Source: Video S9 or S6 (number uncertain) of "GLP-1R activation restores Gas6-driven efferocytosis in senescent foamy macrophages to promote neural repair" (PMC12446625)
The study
The authors ask how taking up myelin debris affects macrophages, and whether exendin-4 (Ex-4, a GLP-1 receptor agonist) and the protein Gas6 influence their handling of apoptotic cells.

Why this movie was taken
It is one of a series of live efferocytosis assays. Mouse bone marrow-derived macrophages are co-cultured with apoptotic mouse cortical neurons (killed with staurosporine). Across the series the macrophages are untreated, given myelin debris (1 mg/mL, 12 h), or pretreated before debris, for example with 400 nM Ex-4, with or without Gas6 knockdown and added recombinant Gas6. Which condition this file shows is not certain; file order suggests debris plus Ex-4. Imaging is label-free optical diffraction tomography in greyscale: no fluorescent marker, so contrast comes from the optical properties of the sample. Single panel. The printed clock runs from 00:00:00 to 01:20:00 (80 min); about 21 distinct images, so roughly 4 min apart (inferred). Scale bar 5 µm.

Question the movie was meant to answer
How do the macrophages and apoptotic material behave towards each other over 80 min, and is any of it taken up?

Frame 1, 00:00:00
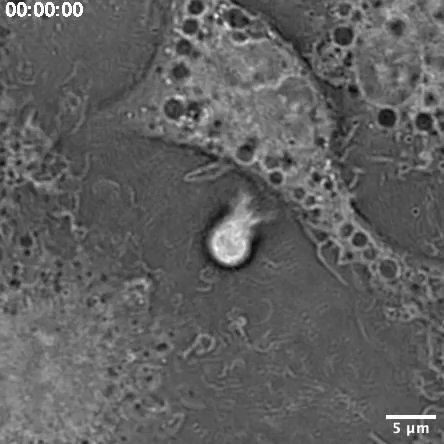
Macrophages clear dying cells by efferocytosis: receptors bind "eat-me" signals such as exposed phosphatidylserine, actin drives membrane around the target, and the resulting phagosome matures and degrades it. Gas6 is a known bridge between phosphatidylserine and the TAM receptors Axl and MerTK (PMC5686386). The experiment asks whether macrophages, probably already loaded with myelin debris and perhaps treated with Ex-4, can still do this with apoptotic neurons. Without labels, contrast follows refractive index, so dense, protein-rich material stands out from dilute fluid.

An elongated macrophage stretches over the gap's edge. It shows two nuclear profiles side by side, divided by a curved dense seam, so it is probably binucleate, although two tightly overlapping cells could look the same. A second macrophage with a clear round nucleus lies beside it, and a third spreads broadly on the opposite side of the gap. Their cytoplasm holds many round, low-index vacuoles up to about 2 µm across, more like fluid-filled endosomes or phagosomes than lipid droplets, which normally have a high index. In senescent cancer cells, vacuoles left after degrading an engulfed neighbour also have a very low index (PMC10669708). Earlier myelin uptake could have produced them here, but one frame cannot show that.

The compact, very dense body in the gap, about 4 µm wide, is probably a shrunken apoptotic neuron or fragment. Its frayed tail points toward the elongated macrophage and nearly reaches its edge, but neither neighbour encloses it. Efferocytosis of this target has therefore not visibly begun. Fine threads across the gap may be retraction fibres or membrane remnants.

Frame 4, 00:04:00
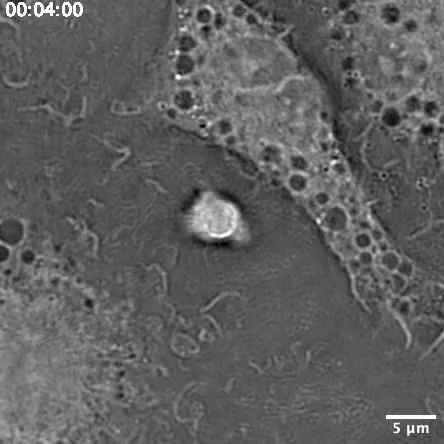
The macrophages are remodelling their edges and internal vacuoles, but none has captured the apoptotic body. It has shifted about 2.5 µm along the gap without getting clearly closer to the elongated macrophage, and its tail no longer reaches toward that cell. Short, blurred projections now leave it in other directions. It has probably rolled on a loose attachment, which argues against a stable tether, although tail collapse or further blebbing could look similar.

The elongated macrophage has drawn in the thin sheet on its side facing the third cell, and its tapering end has narrowed, leaving fine strands that are probably retraction fibres. The loop projecting from its margin near the target is shorter too. The third macrophage has pulled back part of its ruffled edge. Vacuoles have changed position and apparent size in all three cells, consistent with active endosomal traffic, but a focal shift could contribute. No phagocytic cup is visible.

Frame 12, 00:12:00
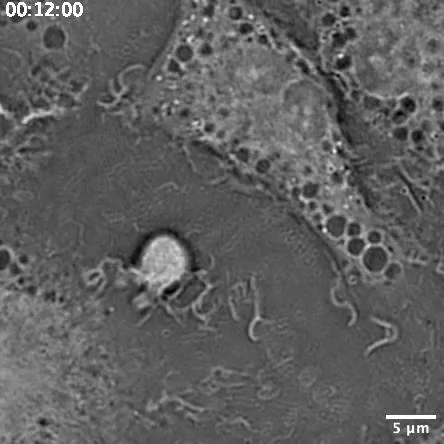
The apoptotic body meets the elongated macrophage briefly but is not taken up. Midway through the interval, it appeared about twice as long as before, with one end against that cell's margin; by 12 min it is round and about 9 µm from it. It may have been stretched by a weak adhesion and recoiled, or a rod-shaped body may have tipped upright; movement during acquisition could also lengthen it. No cup remains at the margin, so binding probably failed before engulfment.

The body now lies nearer the third macrophage, among curled, branching folds at its base. Such threads rearrange within minutes across the gap, so my earlier retraction-fibre reading now seems less likely for many of them than ruffles on a very thin lamella, probably the third cell's. These folds might be probing the body, but do not enclose it.

Another macrophage process, carrying a vacuole and a ruffled edge, has entered beyond the elongated cell, whose tapering end keeps retracting.

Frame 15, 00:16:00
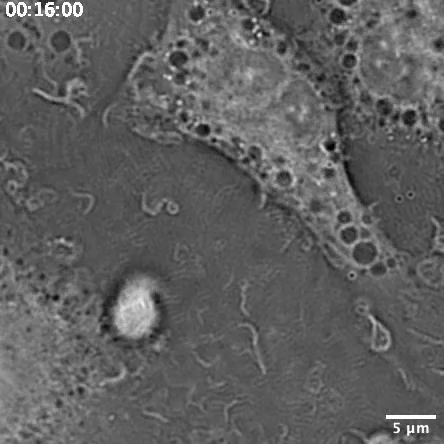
The apoptotic body has moved about 5 µm to the third macrophage's thick, granular cytoplasm, and this cell is now the likeliest to take it up. The folds that gripped its base at 12 min have gone, leaving one side against cytoplasm rich in small vacuoles. Receptors may have bound it while rearward actin flow in the thin lamella carried it inward, as macrophages are known to do with captured particles; passive rolling could give the same shift. The body looks oval and blurred, so it may be tilting, moving or sitting above the focal plane. Its outer side still faces the thin region and no complete rim surrounds it, so this is apposition, not proven engulfment.

The elongated macrophage raises new folds at its broad corner, away from the target. Its neighbour has withdrawn the thin, threaded sheet beside its tapering end, so edge remodelling continues in cells not touching the body.

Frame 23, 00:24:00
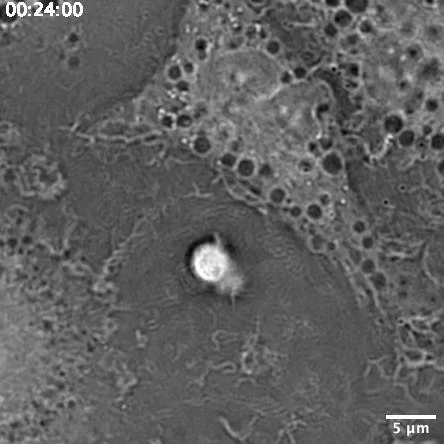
The third macrophage has lost its hold on the apoptotic body, so my view that it was the likeliest to engulf it now looks weaker. At 20 min the body had moved less than 1 µm and was still beside that cell, but drawn out to about 8 µm, with a tapering tail over the granular cytoplasm, as if one end was bound and under tension. By 24 min the tail has gone and the body, a dense core about 4 µm across with a blurred lobe, lies some 9 µm away, nearer the elongated macrophage. That is over 2 µm/min, its fastest step so far. A few adhesions, too sparse to build a cup, probably gave way, though the whole attached patch could also have been dragged by the moving lamella. Spikes on the body may be leftover tethers. No rim encloses it.

A branching web of folds, joined to the elongated macrophage's broad corner by a single ridge, appeared at 20 min and had gone by 24 min, when only a ridge at the corner remained. The web may belong to that cell or to the macrophage process beyond it. New folds on the elongated cell's margin face the body without touching it: probing is possible, but similar ruffling occurs elsewhere.

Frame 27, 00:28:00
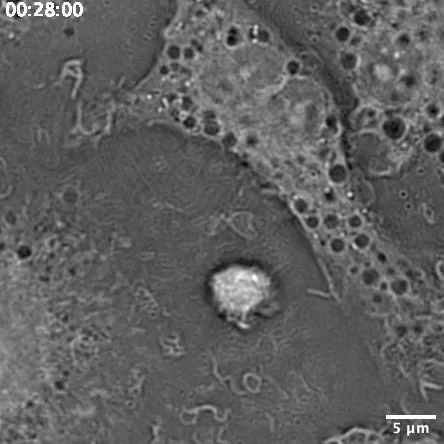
The apoptotic body has changed form rather than been taken up. The compact 4 µm core with its side lobe is now a rough, granular body about 6 µm across, its density more evenly spread. The core may have lost its compact structure as membrane integrity failed (secondary necrosis). But the body was elongated at 20 min, so it may simply be lying broadside or at another focal height. It moved only about 3 µm, less than in recent intervals. A frilled edge on one side could be its own blebs or folds of the lamella beneath; no rim surrounds it.

The elongated macrophage has lost the folds facing the body and drawn much of that margin into a smooth, concave edge, probably under actomyosin tension between adhesions. This weakens the idea that those folds were probing the target. Its neighbour now has a rounded lobe facing it. On the thin lamella, small closed folds have appeared away from the body, perhaps cup-like ruffles that take in fluid, though none is seen to close.

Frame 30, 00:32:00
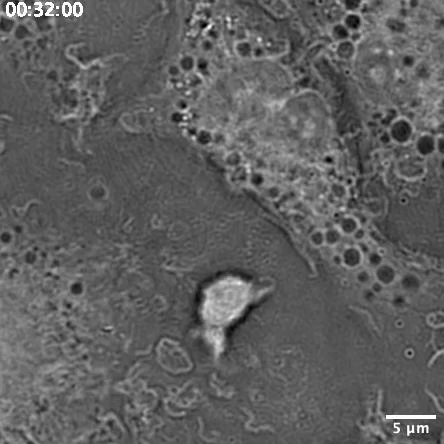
The apoptotic body has compacted again and stays outside the macrophages. Its rough, 6 µm outline is now a smoother oval core about 5 µm long with two projections, one toward the elongated macrophage and one toward the third cell's ruffles. This weakens my secondary necrosis reading, since a ruptured corpse should not readily regain a compact shape. The concave edge between the projections suggests tension between two anchor points, probably on the thin lamella beneath. Remaining contractility in the body is possible too, and its repeated shape changes mean a small living cell cannot be excluded. It moved only about 2 µm, and neither projection visibly reaches a thick cell margin or phagocytic cup.

The elongated macrophage has pulled granular cytoplasm out of its broad corner, leaving a thin looped sheet. The spur on its edge facing the body persists, but its tip has drawn back by about 3.5 µm and lost its side branch. The cell is therefore not advancing on the target. On the lamella, the small ring has gone and a larger closed fold lies near the body; without depth information, I cannot tell whether either took in fluid.

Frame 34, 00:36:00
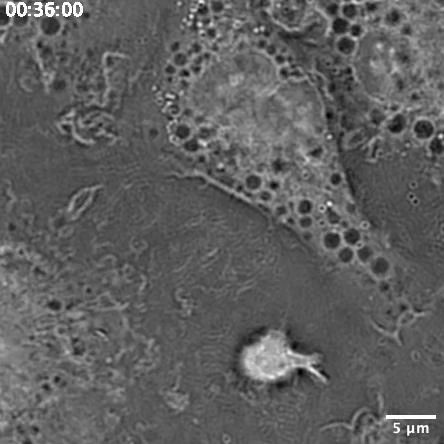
The apoptotic body has escaped the third macrophage's ruffled region rather than being drawn into it. It travelled about 7 µm, and its two separate projections have been replaced by one forked process about 4 µm long, extending roughly in the direction of travel. A protrusion ahead of the body would fit pulling on a new attachment, or crawling by a small living cell, so that alternative gains some weight; a dead body dragged by the moving lamella could look the same. A very faint thread from its upper side toward the elongated macrophage may be a membrane tether, but no cup surrounds the body.

The elongated macrophage has withdrawn the looped sheet at its broad corner and pulled its gap-facing margin into a straighter, ridged edge, while its tapering tip carries a new branched ruffle. Its vacuoles have rearranged but remain abundant. On the lamella, the closed fold near the body's former position has disappeared, consistent with transient ruffling, although completed fluid uptake cannot be excluded.

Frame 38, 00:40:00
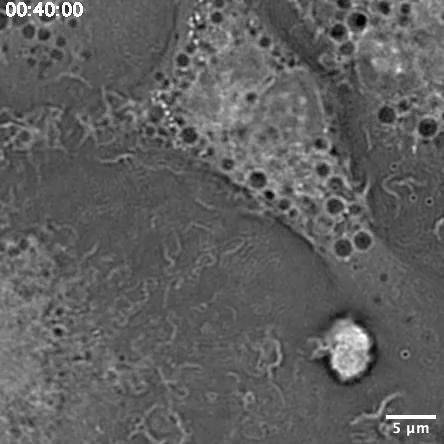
The apoptotic body has moved about 8 µm along the line its forked process pointed, and now lies against the thin, faint tapering end of the elongated macrophage. That process is gone and a short frill trails behind, as expected if the leading process attached and shortened while the rear let go. At about 2 µm/min, this further favours self-driven crawling by a small living cell, though a macrophage pulling a bound corpse could produce the same path. The body is granular, about 4 by 6 µm, and has no enclosing rim or cup.

The elongated macrophage's tapering end, which had been retracting, has spread into a smooth sheet beside the body, while its branched ruffle has gone. The end has lost several large vacuoles, either shifted back or shrunk. Spreading might favour capture, but new folds also crowd the broad corner far from the target, so the remodelling is not clearly directed at it.

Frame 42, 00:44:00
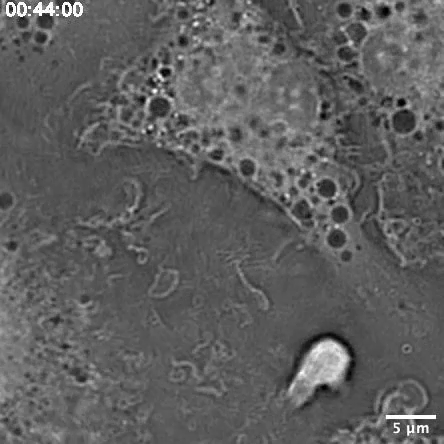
The apoptotic body has pulled away from the elongated macrophage's thin tapering end without being taken up. Its rough, rounded mass has become a smooth, tapered shape about 7 µm long, with a domed end toward that macrophage and two prongs toward the third cell's lamella, and its centre has shifted about 3 µm in the prongs' direction. The prongs may be adhesions under tension, drawn by the moving lamella, or the protrusions of a small living cell that has reversed course. Such repeated, coherent reshaping makes an inert corpse less likely, though tilting could contribute. No cup surrounds it.

The elongated macrophage sends granular cytoplasm and ruffles back into its broad corner, while the sheet at its tapering end has become fainter, so that spreading was not the start of capture. Its neighbour raises a long ridge on a newly textured lamella. Another ruffled margin, probably a further macrophage's, had already reached this side of the body with simple folds by 28–40 min; it now carries more granular cytoplasm and a large curled ruffle to within several micrometres of the body, but does not touch it.

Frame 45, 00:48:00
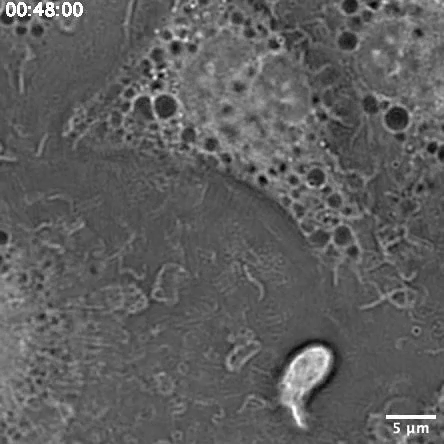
The apoptotic body remains outside the macrophages, now drawn into a teardrop about 8 µm long. Its two prongs have given way to a single curved tail of roughly 3 µm, pointing away from the elongated macrophage, and the head has followed by only about 2 µm. One prong probably detached while the other held and narrowed under tension. A small crawling cell could look similar, with the tail as a protrusion or as a trailing tether. The head's dense border and looser, granular interior look like its own cortex and contents, or an edge effect of focus; no macrophage membrane can be traced around it.

The third macrophage raises closed folds on its lamella, one within about 5 µm of the body, but none turns toward it as a cup. The elongated macrophage has lost the sheet at its tapering end, leaving crowded vacuoles and short spikes, while its broad corner sharpens and a second 2 µm vacuole appears beside the first. The newcomer's curled ruffle has faded, so it is not closing in either.

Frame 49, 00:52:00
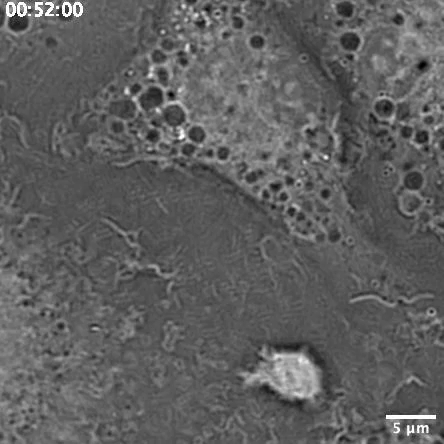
The apoptotic body has let go of its curved tail and rounded up, still outside every macrophage. The teardrop is now a rough, granular mass about 5–6 µm across. A new frayed process about 3 µm long points toward the third macrophage, roughly a quarter turn from the old tail, while the body's centre moved only about 2 µm. The old attachment probably failed, the stretched body recoiled, and another patch now holds. A small living cell swapping one protrusion for another would look the same, and tilting could add to the change. The process ends on thin lamella, well short of granular cytoplasm, with no cup.

The closed folds on that lamella, including the one nearest the body, have gone, so they were not early cups around it. The elongated macrophage draws back its broad corner, where larger vacuoles now cluster, while those in its tapering end look smaller. Vacuole traffic or fusion could explain this, as could focus. The folds between it and its neighbour have largely cleared, leaving a smoother boundary.

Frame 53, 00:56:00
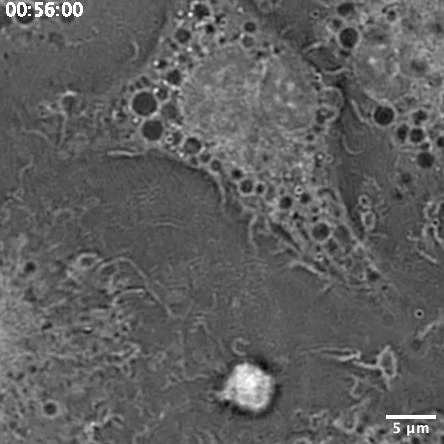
The apoptotic body has moved about 4.5 µm toward the third macrophage, close to the line of its frayed process, and has rounded into a compact, dense mass about 5 µm across. Only a short spur remains on the leading side, so the process probably held at its tip and shortened, drawing the body after it. This repeats the 36–40 min sequence and again fits a small crawling cell, although lamellar flow could carry a bound corpse the same way. A C-shaped fold about 1.5 µm wide has risen beside it, but is too small to be an enclosing cup, and no rim surrounds the body.

The elongated macrophage has shifted vacuole-rich cytoplasm about 5 µm into its tapering end, while its broad corner thins and leaves one vacuole isolated. New spikes and ridges line the advancing end but stop about 10 µm short of the body. Folds have also reappeared between this cell and its neighbour, so the smoother boundary at 52 min was temporary.

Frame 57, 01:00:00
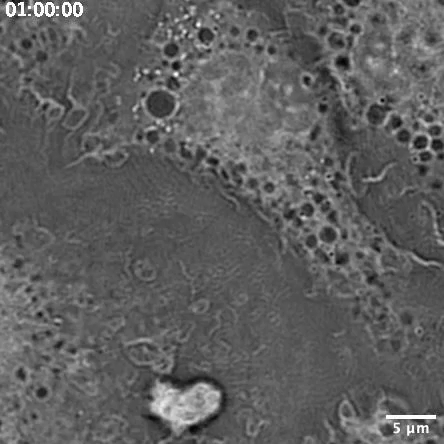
The apoptotic body has moved another 6 µm or so toward the third macrophage, continuing along its leading spur, and has spread from a compact mass into two lobes about 7 µm across. The frayed lobe faces that macrophage while the trailing lobe is smooth, a front-rear difference that suits a small crawling cell, though a corpse bound on one side and carried by lamellar flow could look alike. A closed fold about 4 µm long now nearly touches the frayed lobe. It could be probing, but no membrane encloses the body.

In the elongated macrophage's broad corner, the two neighbouring vacuoles of 2–2.5 µm have given way to one about 3 µm wide, close to their combined volume. Fusion is likely, though the smaller vacuole below could be one of the originals. Small dense granules around it may be lipid droplets or lysosomes, perhaps revealed by focus. The tapering end extends about 6 µm and loses its spikes as the body moves away, so this spreading is not pursuit.

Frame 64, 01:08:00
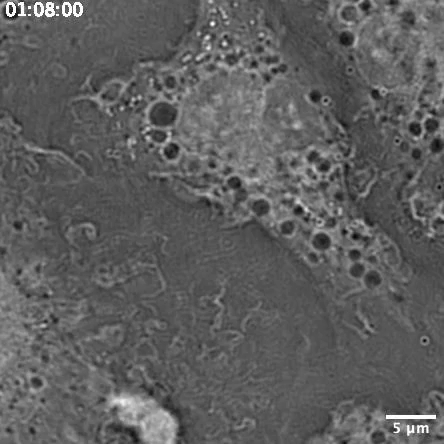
The third macrophage again has the apoptotic body against its granular cytoplasm, the closest approach since 16–20 min, but engulfment is not shown. At 64 min the body gathered into a rounded mass about 5 µm across, with a blunt process of 3–4 µm pointing back toward the elongated macrophage. By 68 min that process had gone, and a new broad lobe had extended from the other side of the core toward the third macrophage, with its tip at the granular cytoplasm; the body's centre followed by about 3 µm. A trailing attachment may have given way while a leading one pulled, or a small living cell withdrew one protrusion and extended another. Its blurred outline suggests it is riding above the focal plane on the thicker cell. A dark, arc-edged space in the bend between lobe and core could be a membrane fold or an optical halo, and the body now meets the image border, so a cup cannot be excluded. The fold touching it at 60 min vanished within 4 min, so it was not a lasting cup.

The elongated macrophage threw out a dense web of folds from its broad corner, then withdrew most of it. The 3 µm vacuole persists, as expected for a fusion product, while the tapering end pulls its vacuoles back about 6 µm.

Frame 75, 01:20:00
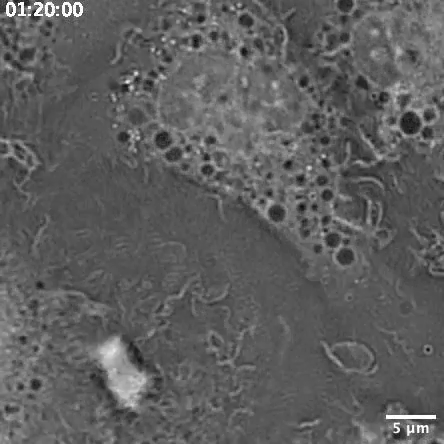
The macrophages end the 80 min without a demonstrated efferocytosis event. At 72 min the apoptotic body lay mostly beyond the image border, again with a short process pointing back toward the gap. By 76 min it was about 7–8 µm deeper over the third macrophage, still partly cut off, and by 80 min it had come about 8 µm back. It is now a dense bar about 7 µm long over that cell's granular margin. Such movement argues against settled uptake, so the dark space at 68 min was probably no lasting cup. The dark flanks are weaker than when the body lay in the gap, which thicker cytoplasm around or beneath it would explain, and without depth information a position inside cannot be excluded. Repeated reversals still suit a small living cell, or a corpse on weak tethers.

The elongated macrophage's fused vacuole steadily loses contrast from 72 min, while other vacuoles around it stay dark. A shift of the whole focal plane is therefore unlikely; denser contents, shrinkage or movement of that vacuole out of the plane remain possible. Its neighbour again holds a vacuole about 2 µm wide where smaller ones clustered at 68 min. It had vacuoles of this size at 44–48 min too, so fusion is possible but the change is not new. Ridges crowd their boundary, and a closed fold on the lamella contains no target. The macrophages are therefore active in ruffling and vacuole remodelling; one uncaptured target says nothing firm about Ex-4.

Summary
Macrophages clear apoptotic cells by binding exposed phosphatidylserine, directly or through bridges such as Gas6, then pushing actin-driven membrane around the target and degrading it in a phagosome. Here, the macrophages kept ruffling and remodelling their vacuoles for 80 min, but none visibly completed this sequence.

The dense target began in the gap near the elongated, probably binucleate macrophage (0 min). It met that cell briefly at about 8 min, then lay against the third macrophage at 16–20 min and separated by 24 min. It reached the elongated cell's thin end at 40 min and left again by 44 min, moving back toward the third macrophage. From 68 min it lay over or against that cell's granular cytoplasm, partly out of view at 68–76 min, and was still moving and changing shape at 80 min. Contacts therefore formed and failed, or the target moved itself.

Folds on the thin lamella appeared and vanished within minutes. In the elongated macrophage's broad corner, two vacuoles probably fused by 60 min, and the product lost contrast from 72 min.

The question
The movie answers the question partly. It shows repeated contact without lasting capture: the target is free at 24 min, beside the elongated macrophage's thin end at 40 min, and away from it at 52 min. No phagocytic cup or enclosing rim could be traced, and the macrophages' edge movements did not consistently follow the target. The end is unresolved: at 80 min the target overlies the third macrophage's margin, and without depth information I cannot tell whether it is above or inside that cell. In another movie of the series (mmc7, condition not known to me), a macrophage does reach a similar-sized dense body, which ends rounded within its cytoplasm with the dark halo gone; that end state is not seen here. The target's apoptotic identity is also unproven. With one target and an uncertain condition, the movie says nothing firm about Ex-4, Gas6 or debris.

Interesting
1. The target extends and loses processes, reverses course and covers at least about 80 µm in 80 min, at up to about 2.3 µm/min (20–24 min). In mmc7 the dense body stayed within about 0.1 µm per 4 min over the first 12 min, before a macrophage disturbed it, then moved up to about 3 µm per 4 min while keeping a round core. Continual movement is therefore not typical of an untouched corpse, but this target always lies on or near a ruffling lamella that could carry it. It could be a small living cell, or a corpse moved by macrophage membrane; its footprint of roughly 13–21 µm² matches the mmc7 body. Confidence: high for the movement, low for the cause. Test: pre-label the neurons, add annexin V and a viability dye, and image corpses with and without macrophages.

2. Low-index vacuoles persist throughout, and some probably fuse (56–60 min). Similar vacuoles occur in other movies of the series, so they are not a signature of this condition. Dense granules in the broad corner become more conspicuous at about 44–72 min, then return near their starting level by 80 min. The cells could be processing swallowed fluid or myelin, with lysosomes or lipid droplets nearby. Confidence: moderate for fusion, low for the contents. Test: labelled myelin, fluid-phase dextran, LysoTracker and a neutral-lipid dye, with a no-debris control.

3. Closed folds form on the lamella without a target inside (one at 80 min), possibly as macropinocytic ruffles. Confidence: high for ruffling, low for fluid uptake. Test: dextran uptake with volumetric imaging and a macropinocytosis inhibitor such as EIPA.

